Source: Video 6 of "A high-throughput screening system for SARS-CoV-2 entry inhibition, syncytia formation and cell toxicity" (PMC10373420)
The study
The authors build a human cervical cancer (SiHa) reporter cell line and expose it to VSV-eGFP-SARS-CoV-2, a replication-competent vesicular stomatitis virus carrying the SARS-CoV-2 Spike protein and an eGFP reporter, to test natural products for effects on infection, cell fusion and toxicity.

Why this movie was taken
It is one of a set with untreated controls and several compounds. Virus was pre-incubated for 1 h with 17-aminodemethoxygeldanamycin, a geldanamycin analogue (HSP90 inhibitor; about 0.56 µM, inferred from the text), then put on the cells for 1 h before fresh medium. Confocal, 20X objective. Panels: top left, ACE2-Cerulean (blue, the Spike receptor, described as membranous); top right, eGFP (green, viral infection); bottom left, H2B-mCherry (red, nuclei; condensed or fragmented nuclei are scored as toxicity); bottom right, merge. One frame per hour; the clock (h:min:s) runs from 0:01 to 21:01, and imaging began about 4 h post-infection. Scale bar 50 µm.

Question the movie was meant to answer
With this compound, do cells become infected and fuse into multinucleate syncytia, and if so when?

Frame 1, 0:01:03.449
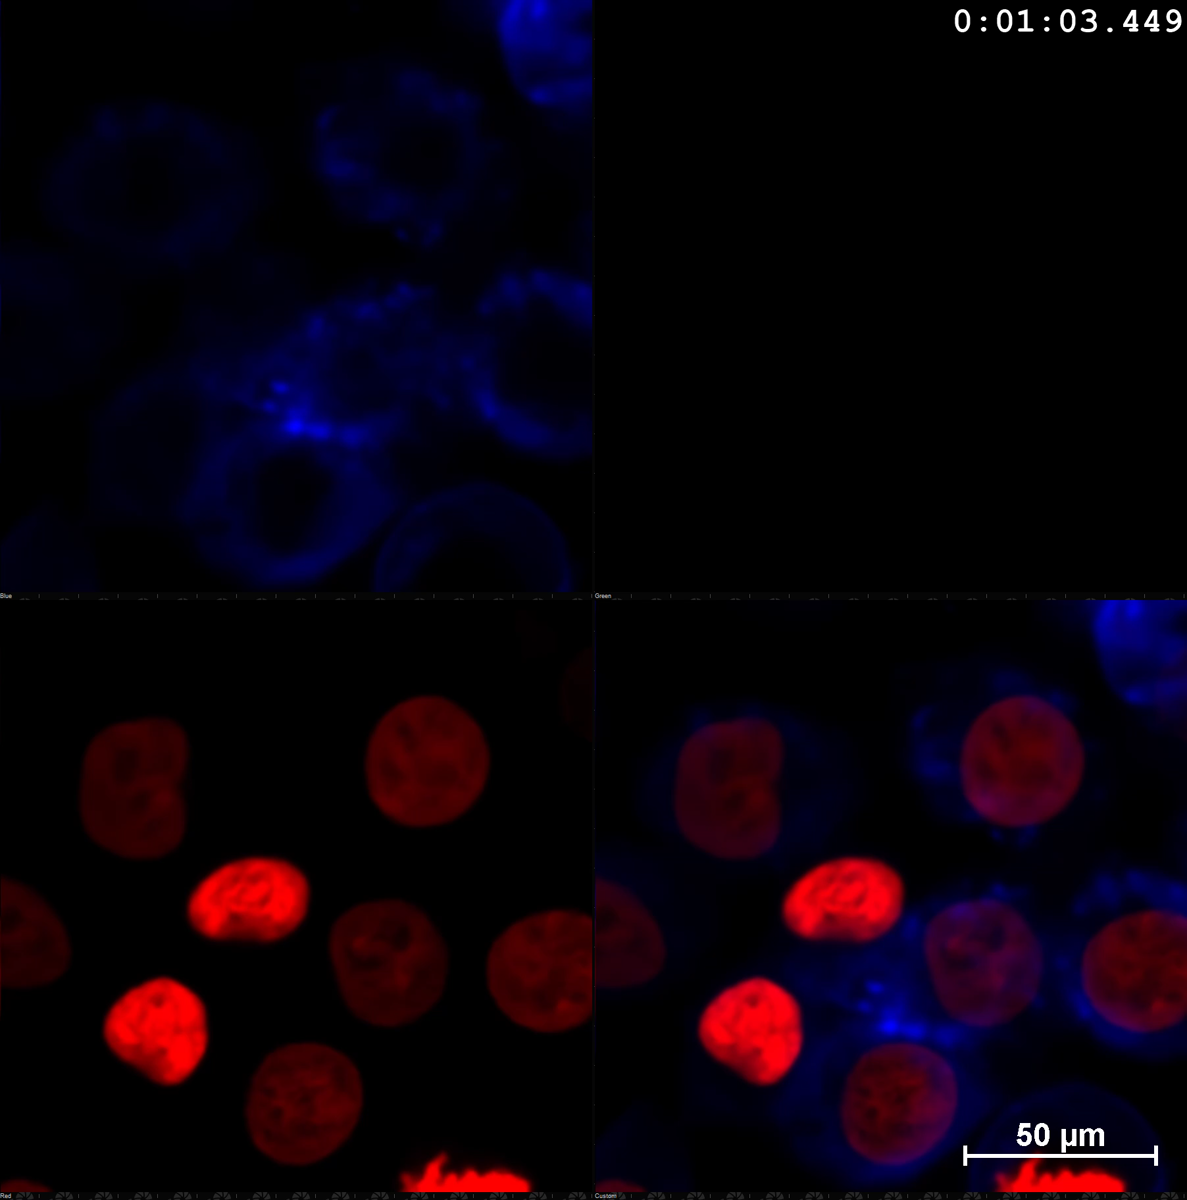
These are SiHa reporter cells carrying ACE2-Cerulean, the receptor that SARS-CoV-2 Spike binds, and H2B-mCherry, which marks chromatin. The chimeric VSV uses Spike to enter, then its own polymerase transcribes the viral genome, including eGFP, in the cytoplasm. Newly made Spike reaching the cell surface can engage ACE2 on neighbours and merge their membranes, pooling nuclei into a syncytium. The drug blocks HSP90, a chaperone that other work shows the VSV polymerase needs, and which many host proteins also depend on. The movie therefore tests infection, fusion and drug toxicity together.

About 4 h after infection, no cell shows detectable eGFP, so viral gene expression is either still too low to see or absent; this frame cannot separate early infection from inhibition. ACE2 levels differ between cells, and the receptor appears in cytoplasmic puncta as well as at cell edges, strongest where two cells meet, a possible site for later fusion. Nuclei are spaced apart, with no cluster suggesting a syncytium. Most are smooth with dark nucleoli. Two are smaller and much brighter but keep internal texture, so higher H2B expression is as plausible as compaction. At the lower edge, a rounded cell holds a dense, ragged chromatin bar, probably a mitotic plate.

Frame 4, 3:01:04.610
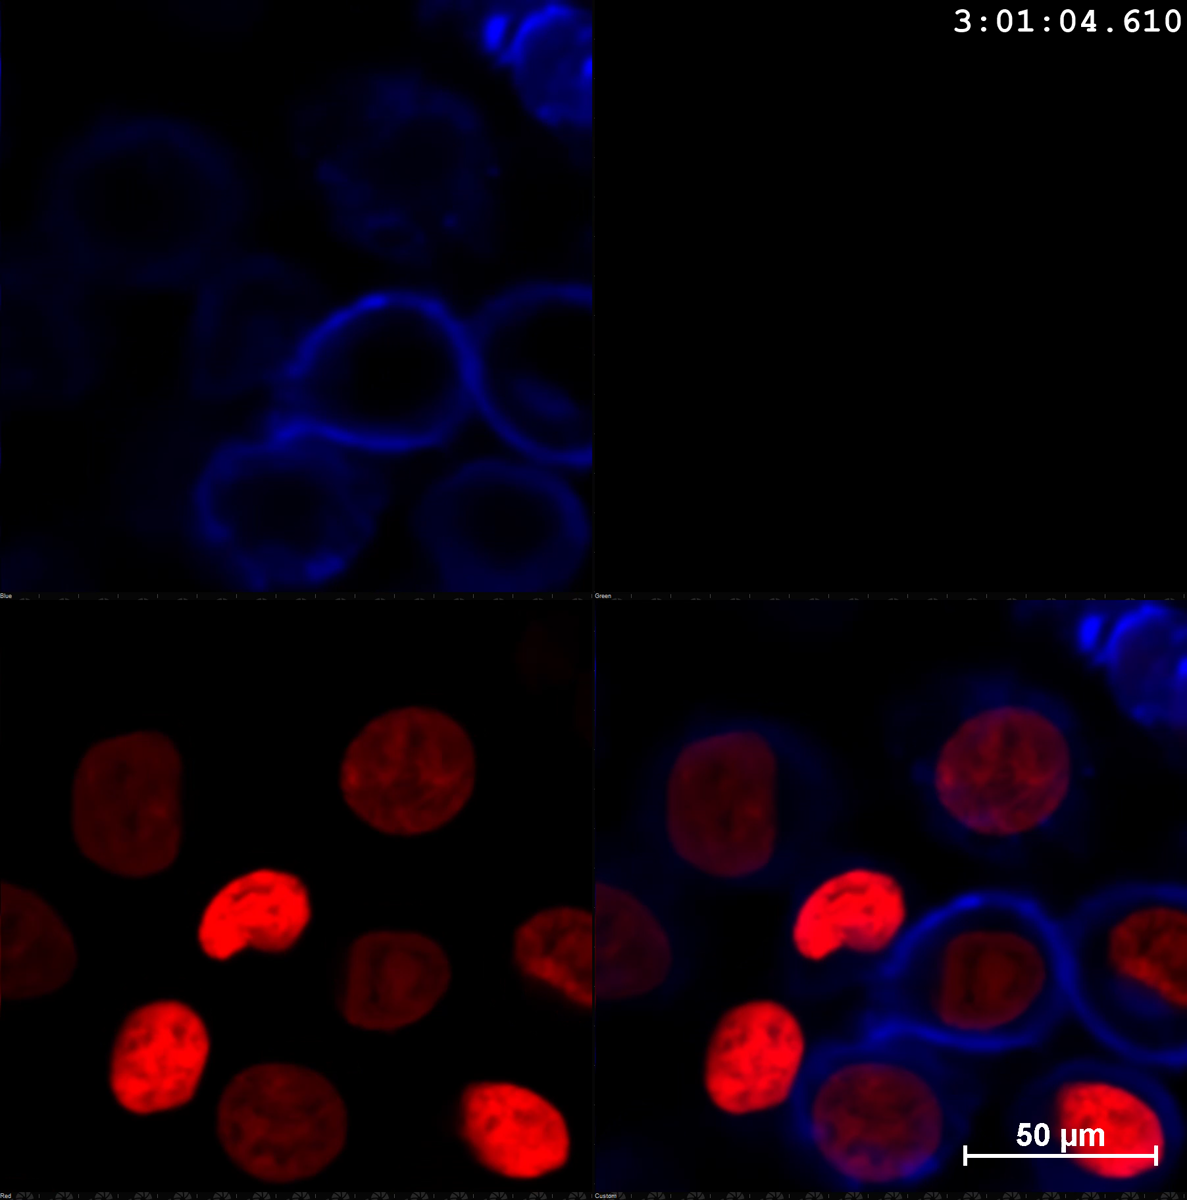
About 7 h after infection, viral gene expression is still below detection: no cell shows eGFP. This could mean blocked entry, a weakened polymerase or slow replication. No fusion is visible either, as the central cell and its neighbour keep separate nuclei with ACE2 along the border between them.

These two cells are changing shape. ACE2, punctate and diffuse at first, resolves over the last two hours into smooth rims, as expected if the cells round up, although a different optical slice could add to this. The central nucleus shrinks and turns angular, while its neighbour's becomes indented and coarse, beside an internal patch of ACE2. Early mitosis or drug stress are both possible; neither nucleus has fragmented.

The ragged chromatin bar was replaced within an hour by a compact, intact nucleus, which supports mitosis with exit, though no sister is seen. The two bright nuclei remain intact, favouring high H2B expression over death.

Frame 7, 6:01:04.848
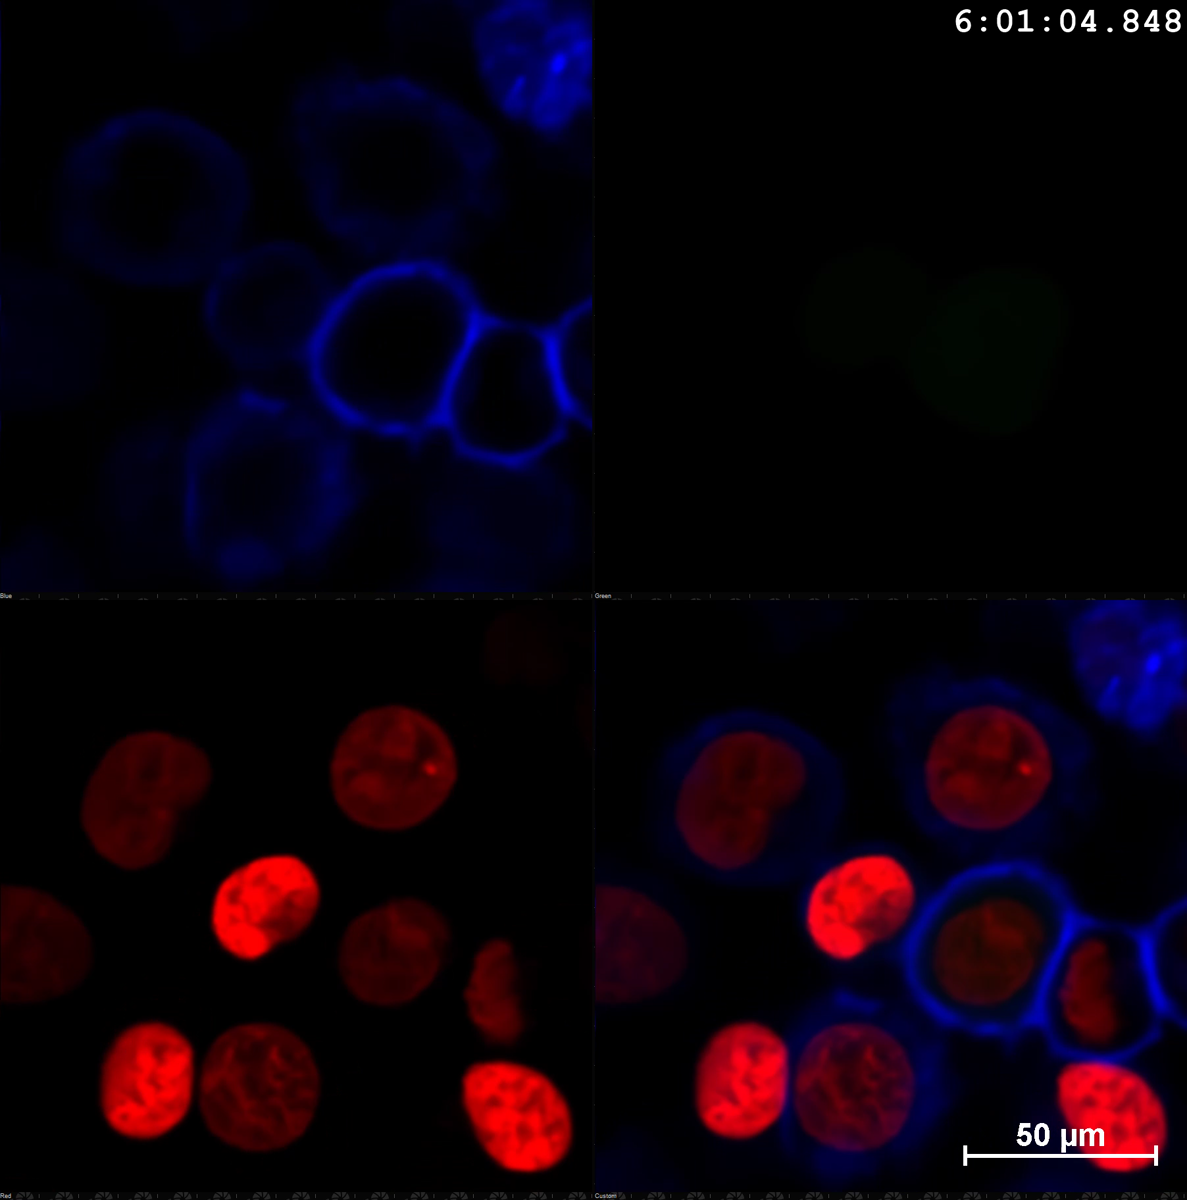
Virus has now reached detectable gene expression in two touching cells: the central ACE2-rich cell and its smaller neighbour with bright H2B. A trace of eGFP appears at 4:01, about 8 h after infection and at the limit of detection, is clear in the central cell at 5:01, and is still very faint at 6:01, so the compound has not fully blocked infection here. The eGFP also fills the nuclei, as expected for a small, freely diffusing protein. The central cell is brighter, and a sharp step in eGFP at their border suggests that their cytoplasm is not shared; no fusion is evident.

The central cell's other neighbour was in mitosis. Its coarse chromatin condensed into a ragged plate, present at 4:01 and 5:01, and by 6:01 a smaller cell holds one slender, decondensing nucleus. An ACE2-lined boundary separates it from a cell at the field edge, probably its sister. The drug therefore has not prevented this division. The central nucleus has rounded up again, so its angular shape was neither mitosis nor lasting damage.

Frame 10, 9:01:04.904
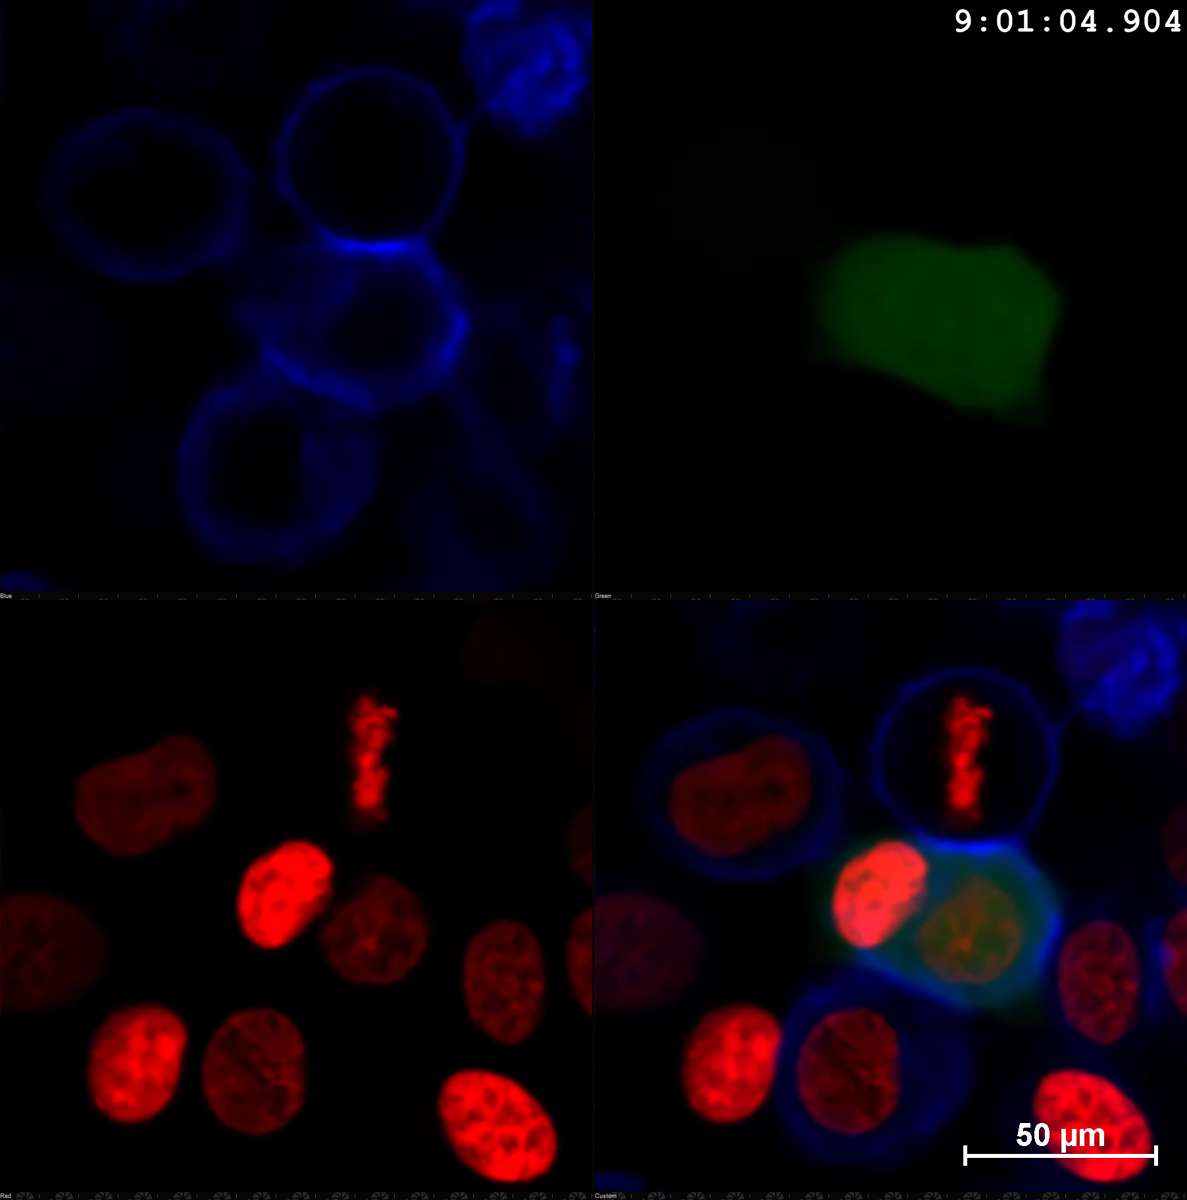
The two infected cells have fused between 8:01 and 9:01, about 12 to 13 h after infection, making this movie's first syncytium. The ACE2-lined wall between them, still present at 8:01, is gone, and their two nuclei lie side by side in one continuous eGFP-filled cytoplasm. Their eGFP roughly doubled each hour to 8:01, when the two cells matched and the earlier step at their border had vanished, so small fusion pores may have opened before the wall was lost. Newly made Spike engaging ACE2 is the probable cause. The ACE2 rim weakens and signal spreads inside, consistent with membrane mixing and internalization. The compound therefore permits both infection and fusion here. Each nucleus keeps its own H2B level, as expected for stably bound histone, and neither fragments.

The uninfected-looking cell above entered mitosis: its chromatin condensed by 7:01 and holds a metaphase plate at 8:01 and 9:01. ACE2 is bright where it touches the syncytium, but eGFP has not entered it. Very faint eGFP, present from 7:01 in the cell to its left, may mark a third infection.

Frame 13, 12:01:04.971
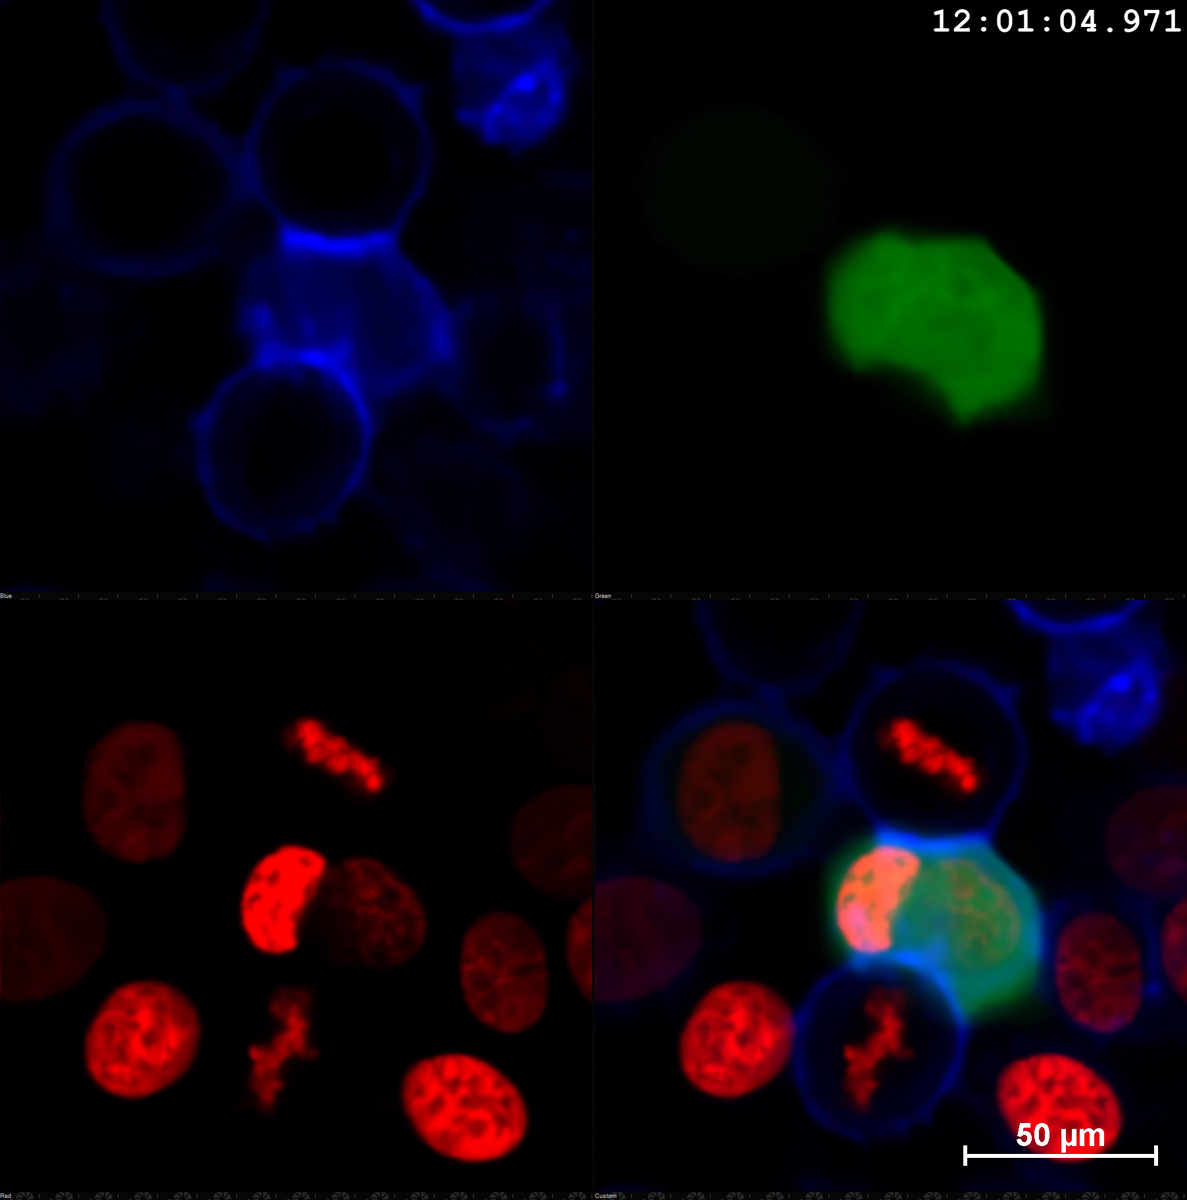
The syncytium keeps making viral proteins but recruits no new partner in these three hours. Its eGFP rises each hour, so the compound is not stopping viral gene expression, and it still holds two unfragmented nuclei. The brighter nucleus becomes indented on the side facing its partner, where ACE2 signal fills the cytoplasm, probably internal membranes collecting between them.

Two neighbours touching the syncytium are in mitosis and remain eGFP-negative, although ACE2 is intense at both contacts, so close apposition with abundant receptor has not been enough for fusion. The lower cell condensed its chromosomes and rounded by 10:01, pressing into the syncytium, and by 11:01 had gathered them into a ragged plate. The upper cell's plate has turned but shown no anaphase since 8:01. Four hours in metaphase is a delay: in this study's virus-free field, plates are gone by the next hourly frame. HSP90 inhibition could contribute, because its co-chaperone SGT1 is needed for human kinetochore assembly (PMC5572923). However, an earlier neighbour divided promptly under the same drug, and an untreated, virus-exposed field holds one cell with condensed chromosomes for over 20 h, so the drug need not be the cause.

The faint eGFP in the left cell roughly doubles each hour after 10:01, supporting a third, separate infection.

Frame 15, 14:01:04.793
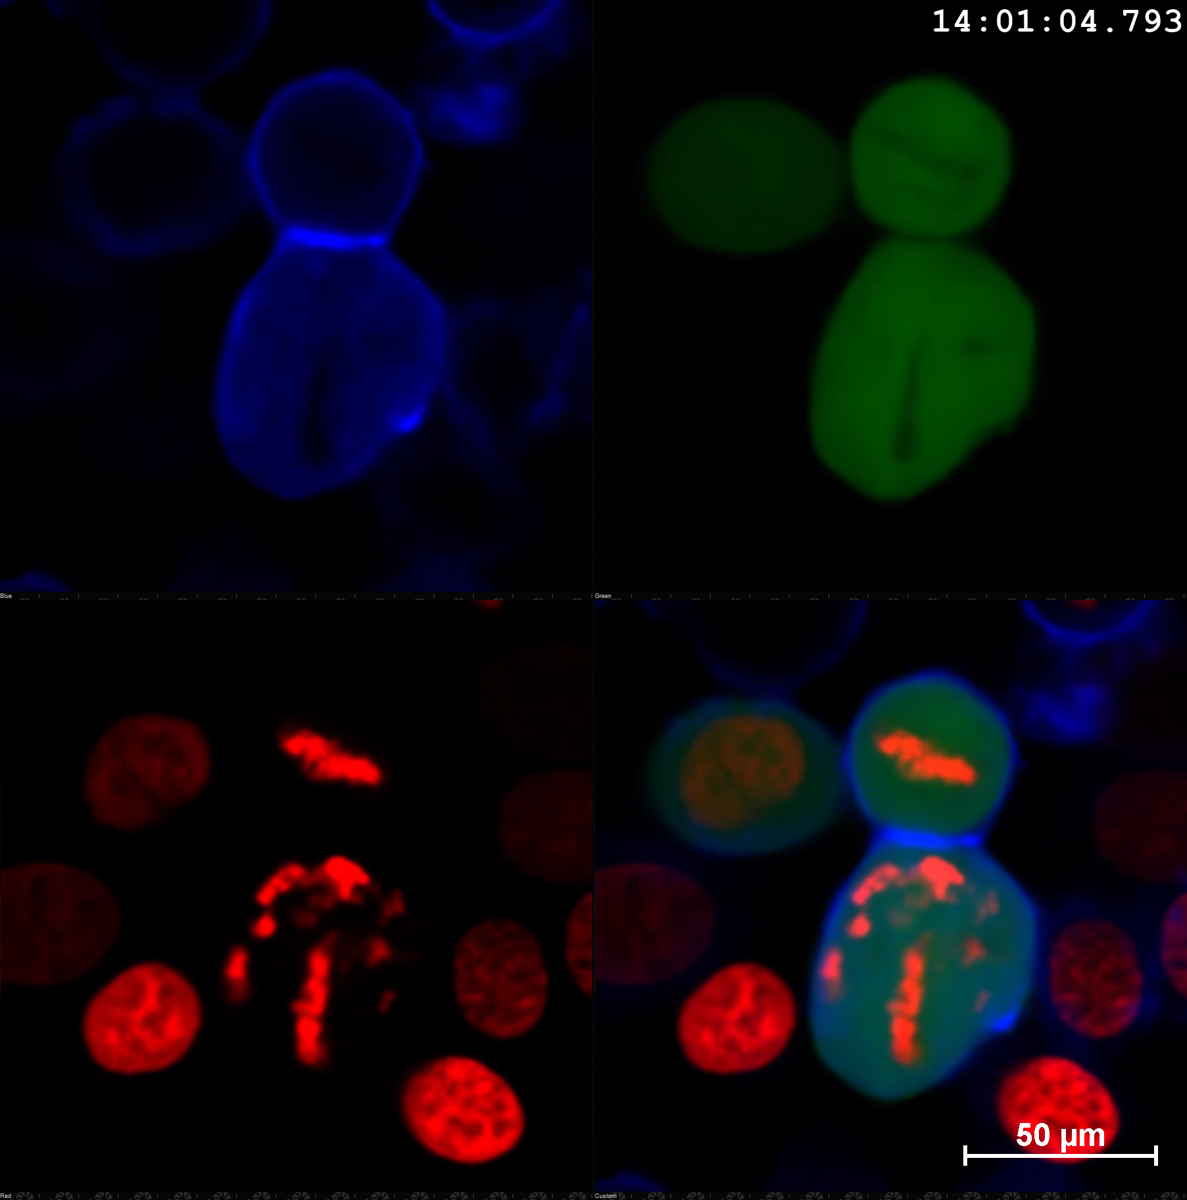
The syncytium fuses with the lower mitotic cell between 12:01 and 13:01, and the newcomer's cytoplasm apparently forces both resident nuclei into mitosis. The ACE2-lined wall disappears and eGFP fills the joined cell, falling by about a third while its area grows by half, which matches simple dilution. Within that hour both interphase nuclei condense into clumps and threads, and by 14:01 these are scattered around the newcomer's intact plate. This fits premature chromosome condensation, known from other fusion work, in which mitotic kinases such as CDK1–cyclin B act on interphase nuclei. The timing and smooth cell outline argue against apoptosis, so condensed chromatin here need not mean drug toxicity.

The upper cell jumps from no detectable eGFP to nearly half the syncytium's level by 13:01 and matches it by 14:01, although the ACE2 wall persists. The left infected cell needed about seven hours for a comparable rise, so small fusion pores carrying eGFP across explain this better than a new infection; they may also have preceded the first fusion. The upper plate still shows no anaphase after six hours, strengthening the case for mitotic delay. The left cell's eGFP keeps doubling hourly, confirming that infection.

